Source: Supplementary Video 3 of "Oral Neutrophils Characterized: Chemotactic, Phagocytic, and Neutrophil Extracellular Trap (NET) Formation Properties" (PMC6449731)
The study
The authors compare human neutrophils collected from the mouth by saline rinses (oPMNs) with neutrophils from venous blood (cPMNs) of healthy donors, testing chemotaxis, phagocytosis, bacterial killing and NET formation.

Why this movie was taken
It is the buffer control for oral neutrophils in the chemotaxis assay; other movies show blood neutrophils and the chemoattractant fMLP. Filtered oPMNs sit on a BSA-coated coverslip in an Insall chamber, with PBS on the North (top) side. The oPMN preparations can also contain some epithelial cells, bacteria and debris. Single panel, 20x video microscopy, greyscale; no fluorescent marker is described for this assay. Fifteen randomly chosen cells are numbered and tracked with MTrackJ in Fiji; colours only distinguish the tracks. The circle marked R is not explained. Images were taken every 30 s for 20 min; this file has 20 frames, so the time per frame is unsure. No clock is printed. Scale bar 100 µm.

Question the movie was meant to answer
How do oral neutrophils move over 20 min when only PBS is present, and is there any preferred direction?

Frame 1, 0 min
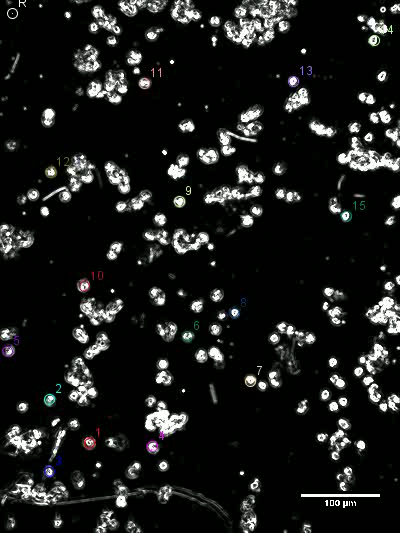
These are neutrophils that have already left the blood, crossed the oral tissues and been rinsed from the mouth, so they have probably met bacteria and inflammatory signals before reaching this BSA-coated coverslip. In neutrophils generally, receptors such as the formyl peptide receptors sense a gradient and bias Rac- and PI3K-driven actin assembly toward the front, while myosin contracts the rear; integrin adhesion gives traction. Here the chamber holds only PBS on its North side, so no attractant is supplied: any movement should reflect spontaneous motility, fluid drift or signals from neighbouring cells and residual bacteria. The test is whether the cells move at all, and whether they favour one direction.

At the start, most single cells, including the fifteen marked for tracking, are compact and round, roughly 10–15 µm across, with no obvious leading edge or tail, so they do not look polarised, although fine lamellipodia could escape detection at 20x. Many others sit in clumps of a few to dozens, which may reflect activation-induced adhesion, mucus or NET-like material from the mouth; without a DNA or viability label, these cannot be separated. Smaller particles and long fibres probably represent oral debris. One frame cannot reveal motility.

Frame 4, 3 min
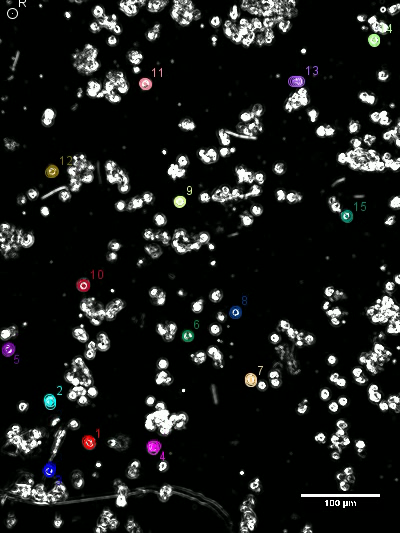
Most oral neutrophils are staying put, which suggests little spontaneous crawling when only PBS is supplied. Most of the fifteen tracked cells remain round and shift by only a micrometre or two. Cell 13 is the clearest exception, moving about 7 µm sideways in small, same-direction steps while the clump beside it holds still, so drift of the whole field does not explain it. Cell 2 shifts about 4 µm away from the PBS side.

A few untracked cells move more than the tracked ones, so some oral neutrophils can probably still polarise without a supplied attractant. Below cell 13's clump, the end cell of a short chain stretches out within the first minute, lets go and contracts to a compact body about 14 µm away. Near the PBS edge, a round cell between two large masses turns teardrop-shaped and shifts sideways. Well beyond cell 7, another covers about 12 µm to join a neighbour. A front that extends and a rear that releases would explain these moves, although a sticky tether could also pull a cell along. Their headings differ, so they show motility without a shared direction.

Elsewhere, a tight pair above cell 10 opens into two cells and one cell parts from the end of a chain beyond cell 9. Some debris fibres also pivot, showing that passive forces act here.

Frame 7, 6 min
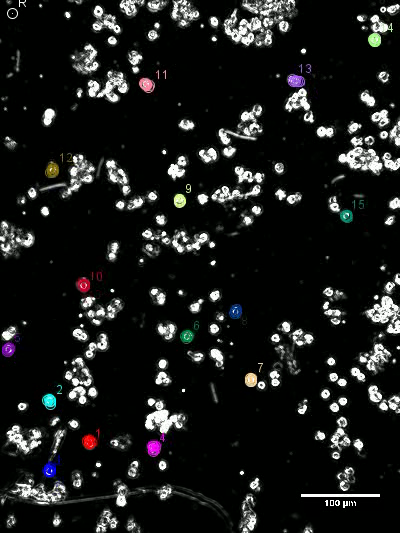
The oral neutrophils still show local, undirected motion rather than sustained migration. Cell 13 doubles back by about 7 µm to near its start, which argues against a stable front and rear. Cell 11 begins a diagonal shift of a few micrometres away from the PBS side, while cell 12 starts to edge toward it. Most other tracked cells stay round and in place, so there is still no common heading.

Untracked cells give better evidence of active shape change. Just below cell 6, a round cell puts out a narrow projection several micrometres long while its body shifts about 5 µm the same way; a pseudopod pulling the body forward is the likeliest reading, since a tilting pair should show two rounded ends. Near the PBS edge, the teardrop-shaped cell moves about 6 µm away from PBS with its narrow end trailing, as a polarised neutrophil would. The cell that parted from a group beneath cell 13 drifts back toward the clump above. Beside cell 9, the end cell of a chain separates and moves 8–9 µm toward cell 9.

Contacts change in both directions: the group below cell 10 loosens into more distinct cells, and the pair above cell 10 draws together. Fibres beside cell 12 keep pivoting, so passive forces contribute too.

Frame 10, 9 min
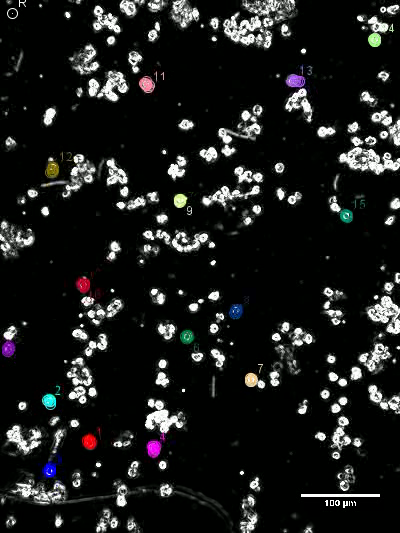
The tracked oral neutrophils remain nearly stationary, so with only PBS supplied there is still no shared heading. Cell 13 keeps to its short back-and-forth path, and cells 11 and 2 add little net displacement. Cell 12 creeps on toward the PBS side by a micrometre or two, and a small knob brightens on its PBS-facing edge by 9 min while the nearby fibre is still separate from it. A protrusion would fit, though a particle stuck to the cell could look the same.

Some untracked neutrophils remodel their shape. The cell just beyond cell 9 stretches toward the neighbouring cluster, then rounds up against it, perhaps guided by contact or local signals. The cell below cell 6 draws in its narrow projection and becomes compact again, keeping the few micrometres it had gained; actomyosin contraction would do this, and the polarity was clearly not sustained. Near the PBS edge, the teardrop-shaped cell settles against the group it was approaching, its narrow end still pointing back toward PBS.

Between cells 9 and 10, a tight pair resolves into two cells. Fibres beside cell 15 and below cell 6 swing on the spot, so passive motion still contributes.

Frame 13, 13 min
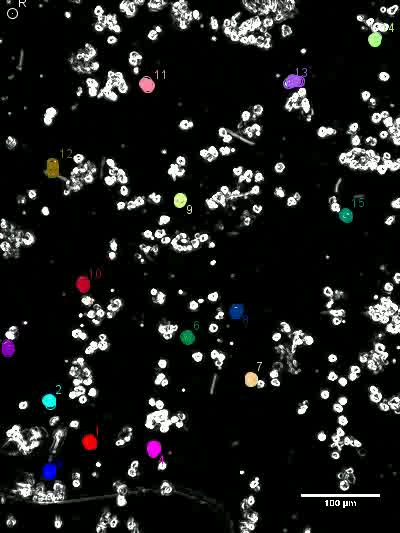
With only PBS supplied, the oral neutrophils still do not migrate as a population: most tracked cells stay round and in place, and the few that move disagree in heading. Cell 13 pushes past its starting point to the side opposite its first run, with a bright edge showing ahead of its earlier track from about 11 min. Cell 12 continues a few micrometres toward the PBS side. Its movement began before the debris fibre reached it, so a nudge cannot explain the start, although the fibre now touches it and may add to the motion. One cell's step is not evidence of attraction.

The untracked cell beyond cell 9 moves several micrometres further into the neighbouring cluster, in the direction it had stretched earlier. Repeated protrusion and rear contraction, perhaps with local adhesion, would explain this, although sticky material could also be reeling it in.

Above and beyond cell 7, a clustered cell sends a narrow process about 10 µm out of its clump toward the granular material, along a faint strand that already joined the two. This looks more like a cell extending along a physical guide than like tilting, but without an actin or membrane marker a stretched, adherent strand is also possible.

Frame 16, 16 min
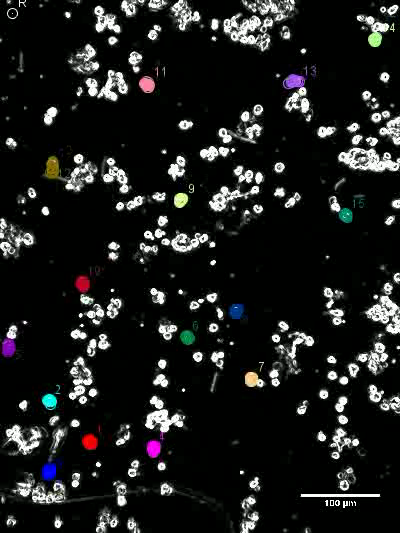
The oral neutrophils still do not migrate as a population in PBS. Most tracked cells, including cell 11, hold their positions. Cell 13 draws back from the outer end of its latest step by about 14 min, so that reach was not sustained. Cell 12 edges only another few micrometres toward the PBS side, still touching the fibre, so it adds no convincing evidence of directed crawling.

The clearest active-looking change is beyond cell 7. The process that left the clump thickens, and by 16 min a cell is drawn out between the clump and the granular material, with its far end broadened inside that material. A neutrophil pulling itself along the strand would look like this; passive stretching by sticky material is the main alternative.

Between cell 6 and cell 8, a compact, lobed form lengthens by 15 min and stays elongated. Transient actin-driven polarity without net travel could explain this, but a pair tilting onto its side would look similar. Beside cell 9, the two-lobed body that left its chain moves about 4 µm closer to cell 9, continuing in the same direction as before; slow crawling is therefore plausible.

The untracked cell that entered the cluster beyond cell 9 can no longer be followed reliably as its neighbours rearrange into rounder, more distinct cells.

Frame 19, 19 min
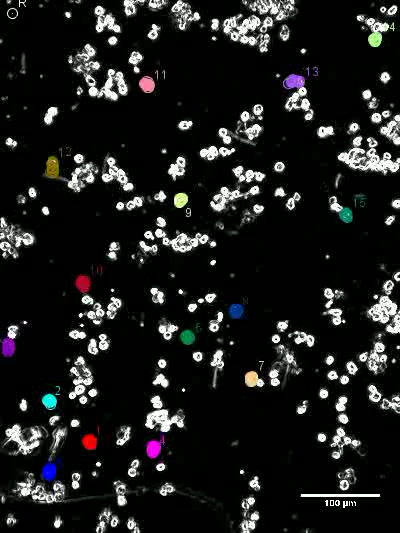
With only PBS supplied, the tracked oral neutrophils remain mostly round and stationary, with no shared heading; cells 12 and 13 add almost no displacement. This fits cells that are not sustaining a polarised actin front, but it does not show whether they are quiescent, strongly adherent, exhausted or dying.

Untracked cells show that not all of the population is inert. Beyond cell 7, the drawn-out cell lets go of its clump by 17 min and is compact again within the granular material by 18 min, about 20 µm from where it began. Extension, rear release and rounding is the sequence expected of a crawling neutrophil, here probably guided by adhesive debris, although elastic recoil of a strand could help. Beside cell 11, the upper cell of a pair separates from its partner and stretches toward the granular clump above, which it nearly reaches by 19 min.

The elongated form beside cell 8 did not stay elongated: it shortens by 17 min, then lines up with the round cell below, and the two look joined by 19 min. A brief protrusion or tether could explain this, as could a tilting pair. The fibres below cell 6 and beside cell 7 also change position, so passive forces remain likely. The movie therefore gives a low-motility, undirected baseline for comparison with fMLP.

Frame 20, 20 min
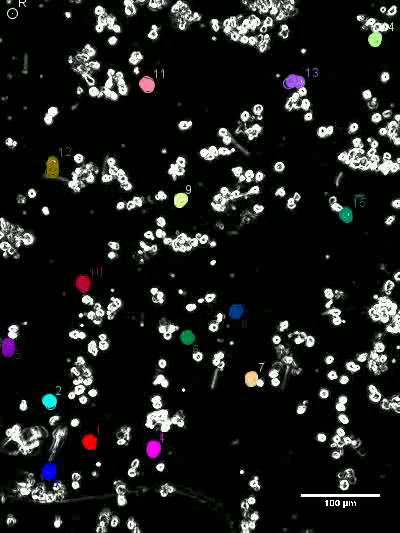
The tracked oral neutrophils stay in place over the last interval. None moves appreciably, and even the most displaced, cells 12 and 13, have paths only about 10–14 µm across, roughly one cell diameter. In the study's companion movie, blood neutrophils facing fMLP typically cover several tens of micrometres in the same 20 min, so sustained migration would have been obvious here. The few displaced cells also disagree: 13 went sideways and reversed, 12 moved toward the PBS side and 2 away from it, so PBS imposed no visible direction.

Only local rearrangements continue. Beside cell 11, the stretched cell now reaches the granular clump, drawn out between it and the former partner, as an adhesive or protruding cell would be. Below cell 13, the fibre attached to a small group swings to a steeper angle while the attached cells hold position, which points to passive motion of debris rather than cell traction. Below cell 6, the rounded bodies at the fibre's end shift against one another, probably as a loosely bound group. Whether the still cells are resting, firmly adherent or impaired remains unresolved; the fMLP movie can test whether they respond.

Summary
Oral neutrophils have already left the blood and met the mouth's microbes. In neutrophils generally, directed crawling needs a sensed gradient, a stable actin front, a contracting rear and adhesion for traction. With only PBS supplied, these cells did not migrate as a population. At 0 min most were round, either single or clumped, and most tracked cells stayed within a few micrometres of their starting points through 20 min.

Cell 13 ran about 7 µm sideways, returned by 6 min, passed its start on the other side by 11–13 min and then drew back. Cell 12 moved about 11 µm toward the PBS side between about 5 and 16 min, starting before debris touched it. A minority of untracked cells did more: several stretched, released and rounded up 12–20 µm away, usually next to other cells or debris, and one moved about 19 µm away from its chain toward cell 9. Many clumps loosened into distinct round cells. Swinging fibres show that passive forces contributed. Polarity was brief and local, not sustained or shared.

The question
In PBS, oral neutrophils showed little movement and no convincing preferred direction. The movie answers clearly for sustained migration: the fifteen tracked cells stayed within about one cell diameter, most within a few micrometres. It answers only partly for weak bias. Cells 12, 5 and 10 shifted toward the PBS side, cells 2, 4 and 11 away, and cell 13 mainly sideways. The smaller steps are close to what rolling, contact or tracking error could produce, and fifteen cells are few. The uncertain frame interval limits speed estimates. In the companion movies, tracked oral neutrophils facing fMLP also cover only about a cell diameter or less, blood neutrophils in PBS typically about 10 µm, and blood neutrophils facing fMLP typically about 60 µm. Low motility is therefore not just the absence of attractant. Another study also found no oral-neutrophil chemotaxis along an fMLP gradient and linked this to their higher activation (PMC13757336). Why these cells stay still is not shown here.

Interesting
First, a few untracked cells do travel. Beyond cell 7, one leaves its clump along a strand between 11 and 18 min and rounds up about 20 µm away in granular material; below cell 13, another stretches and detaches within 3 min. I have moderate confidence that these are active, because extension, release and rounding follow in order, but recoil of mucus or DNA strands could contribute. Live actin and DNA imaging, with actin inhibition or DNase, would test it.

Second, many clumps open into separate round cells between 0 and 20 min, clearly in the groups below cell 10 and near the PBS side. Weakening adhesion, dissolving mucus or simple settling could explain this. I am confident of the change, but not its cause, because focus also affects how distinct cells look. Mucolytic treatment and z-stacks would help.

Third, cell 13 reverses while its neighbouring clump largely holds position, and the cell below cell 6 extends and then withdraws a narrow projection around 3–9 min. Weak, unstable polarity is likely, with moderate confidence. Comparing live and fixed cells, with viability and integrin labels, would separate motility from passive rocking.

